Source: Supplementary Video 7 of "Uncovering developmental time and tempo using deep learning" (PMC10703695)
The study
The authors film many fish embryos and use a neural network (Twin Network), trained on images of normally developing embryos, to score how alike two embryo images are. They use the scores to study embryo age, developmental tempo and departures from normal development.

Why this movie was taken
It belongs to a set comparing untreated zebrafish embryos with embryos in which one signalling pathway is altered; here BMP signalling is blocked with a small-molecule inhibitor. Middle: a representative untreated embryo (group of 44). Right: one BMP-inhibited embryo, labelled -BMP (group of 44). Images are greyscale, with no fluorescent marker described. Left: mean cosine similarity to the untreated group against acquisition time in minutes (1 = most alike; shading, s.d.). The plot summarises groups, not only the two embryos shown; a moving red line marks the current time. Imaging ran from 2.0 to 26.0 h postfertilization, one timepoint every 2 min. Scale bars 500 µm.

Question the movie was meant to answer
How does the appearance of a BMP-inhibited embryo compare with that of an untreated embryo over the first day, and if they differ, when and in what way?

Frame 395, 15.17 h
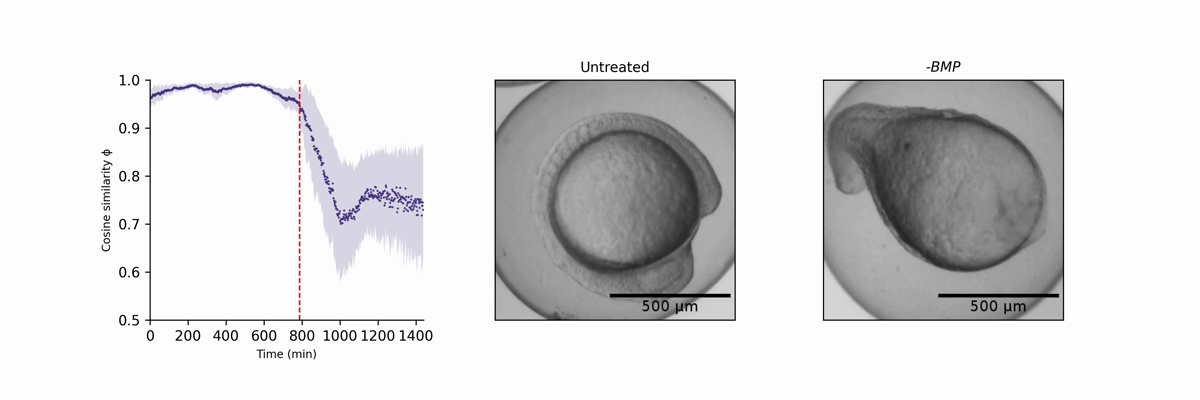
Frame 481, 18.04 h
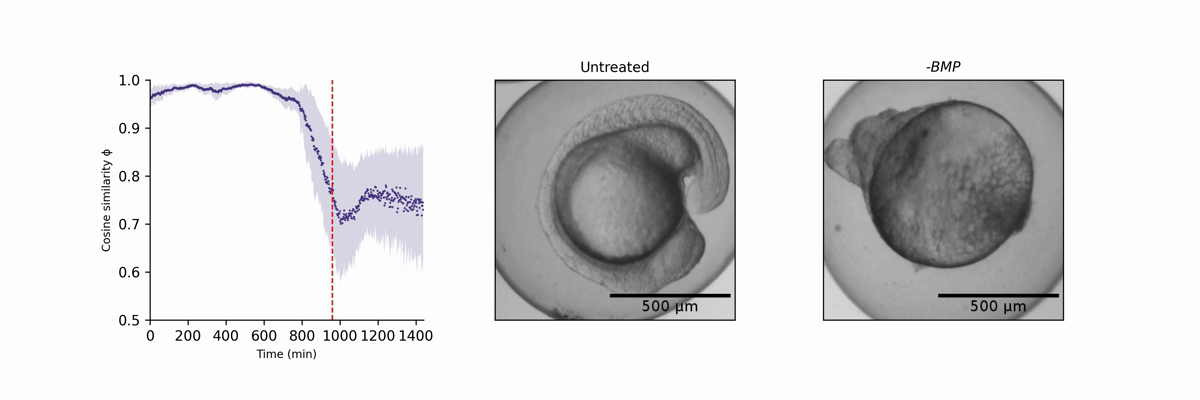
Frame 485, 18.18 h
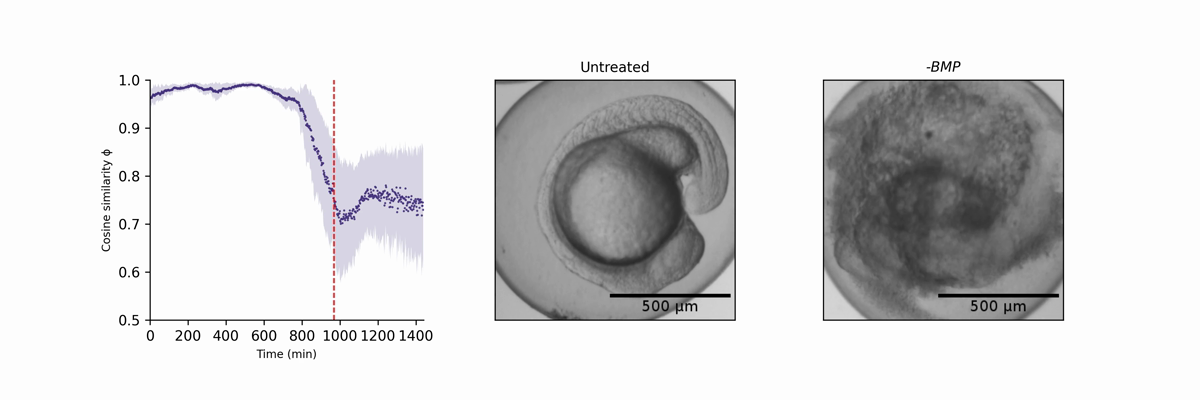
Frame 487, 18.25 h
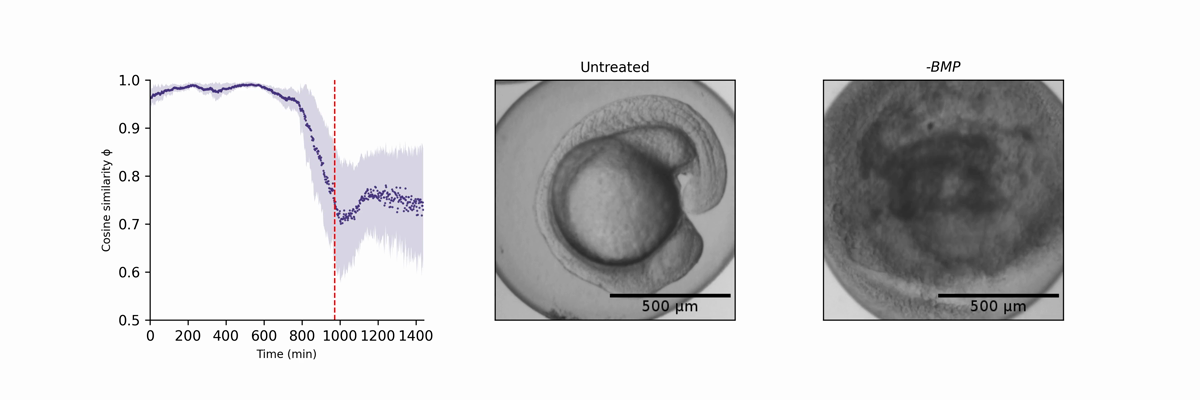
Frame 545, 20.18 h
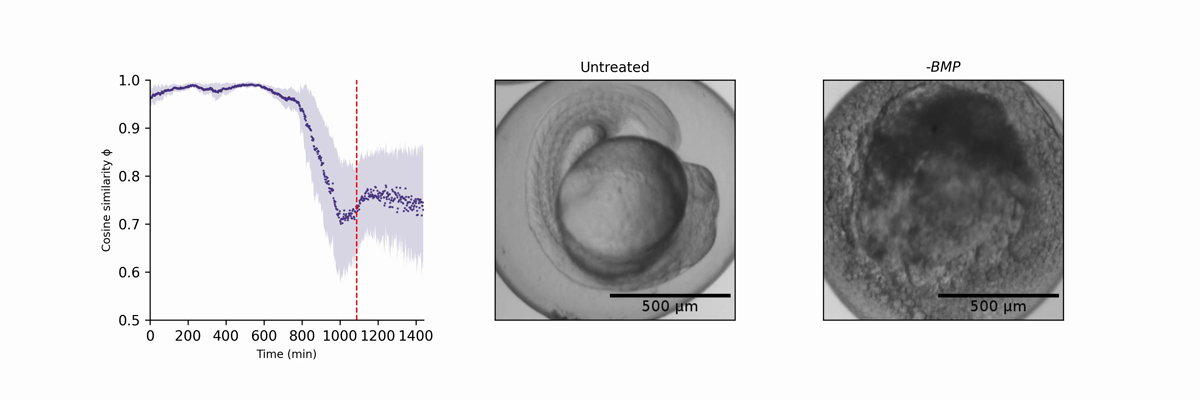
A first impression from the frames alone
A cobblestone texture spreads from the head end over the yolk during the hour before rupture. Seen: a translucent bump at the head end (16.37 h) becomes a small opaque knob by 17.08 h with a dark patch beside it. By 17.74 h a patch of pale rounded units with dark borders surrounds it, and by 18.04 h this texture covers much more of the visible yolk, while the yolk outline stays round and sharp. The burst follows within minutes. Inference: a front of cell rounding or detachment, or of yolk granules separating beneath a failing surface layer, may start at the head end and travel over the yolk. It begins far from the tail end, where a belt of expanded somites would be expected to squeeze hardest. The texture could therefore be a visible precursor that predicts which embryos burst and where.

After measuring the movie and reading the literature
Bubbly texture spreads from head before embryo bursts
In one BMP-blocked zebrafish embryo, small pale rounded units appear around the collapsing head and spread over part of the yolk during about 50 minutes, just before the embryo bursts.

What could not be tested comes first: there is one bursting BMP-inhibited embryo (1 of 1), no second one to repeat it in, and no marker to say what the units are or whether they cause the burst.

What is seen is real. This strongly dorsalized embryo is stretched by 12-14 h, then its tail coils on the left and the yolk rounds up. At the head end a clear bump remains, with faint tissue smudges beside it from about 14.6 h. Between 16.4 and 17.0 h the bump shrinks to a dark knob and the smudges condense to a dark patch. Pale rounded units then appear around it and spread over the head-side yolk until rupture at about 18.1 h.

Fine texture rises above 1.4 times its earlier level at 17.18 h at 120-180 um from the knob and in order outward until 17.98 h at 300-360 um, about 4 um per minute. Against 11 other starting points round the rim, the knob fits best in 8 of 8 settings, though the correlation is moderate, 0.30-0.50. Chorion sharpness and background stay steady, so focus and lighting do not explain it.

Some measurements go against a simple front. On the far, tail side a fifth to a quarter of the area becomes textured earlier. Only one of five tracked rays advances cleanly. The units themselves drift, though less far than the edge. An absolute texture score does not separate this embryo from others.

Cells rounding up and losing contact is the likeliest reading: units of about 24 um start in collapsing head tissue, and loose round bodies are seen at rupture. Yolk lobules separating under a failing membrane remain possible. Both are inference.

The idea that the patch marks where the embryo breaks is not supported: material first appears mainly at the top while the knob sits at the right, although the breach itself fell between kept frames. Prediction of bursting is untested. Three severe BMP-loss embryos that do not burst lack the front by eye. One untreated embryo bursts without it, so the sign is not needed for bursting in general.

The source paper shows disintegrated embryos as endpoints only. Its parent data paper says BMP-inhibited embryos frequently disintegrate; yolk burst by expanded somites is established; rounding of surface skin cells, most on the head, is known in another mutant. What is left as new is the head-first order and timing before one burst. My search covered titles and abstracts only. Interest is modest until scored across the 44 embryos.

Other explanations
1. Yolk granules or lobules separating beneath a failing yolk membrane: about 27%. For: texture lies over the yolk, which fails next; some texture also rises on the tail side. Against: main start is the head patch. Not separable without markers. 2. Head tissue or loose cells sliding or squeezed over the yolk: about 10%. For: units drift 55-63 um. Against: the edge moves further and in another direction. 3. Focus, lighting or rotation: about 3%. Against: steady chorion edge and background and the knob-centred order. Compatible with all: mechanical constriction causes the burst and the texture is only a parallel sign of dying.

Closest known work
Nearest opened: PMC10250202 (EmbryoNet, source of the images; word search): BMP-inhibited embryos frequently disintegrate. Same outcome and data set; no spreading texture in the passages read, and its videos were not seen. PMC3907431 (opened): introduction says that in severe swirl/bmp2b and somitabun/smad5 zebrafish anterior somites expand, constrict the yolk and make it burst. Same burst; no texture described. PMC4169241 (opened): in goosepimples/myosin Vb mutants surface skin cells round up, most on the head, at 36-48 hpf. Similar look; other cause and age, most larvae recover. PMC8496789, PMC2652113, PMC2700972: abstract openings only. What is left as new: only the head-first order and timing of the texture before the burst, in one embryo.

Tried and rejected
Automatic circle fitting with a fixed threshold was contaminated by the dark rim; replaced by an eyeballed moving disc with baseline-relative bins. Absolute texture as a control across movies came out against specificity: C5, C4 and swirl yolk windows score about 0.35-1.0 without cobblestones, so absence there is by eye only. Ray tracking gave a clean advance on 1 of 5 rays. Focus and lighting change tested and rejected. Alternative origins tested: 11 of 11 others fit less well than the knob in all 8 settings. The 22 C movie is too small to judge.

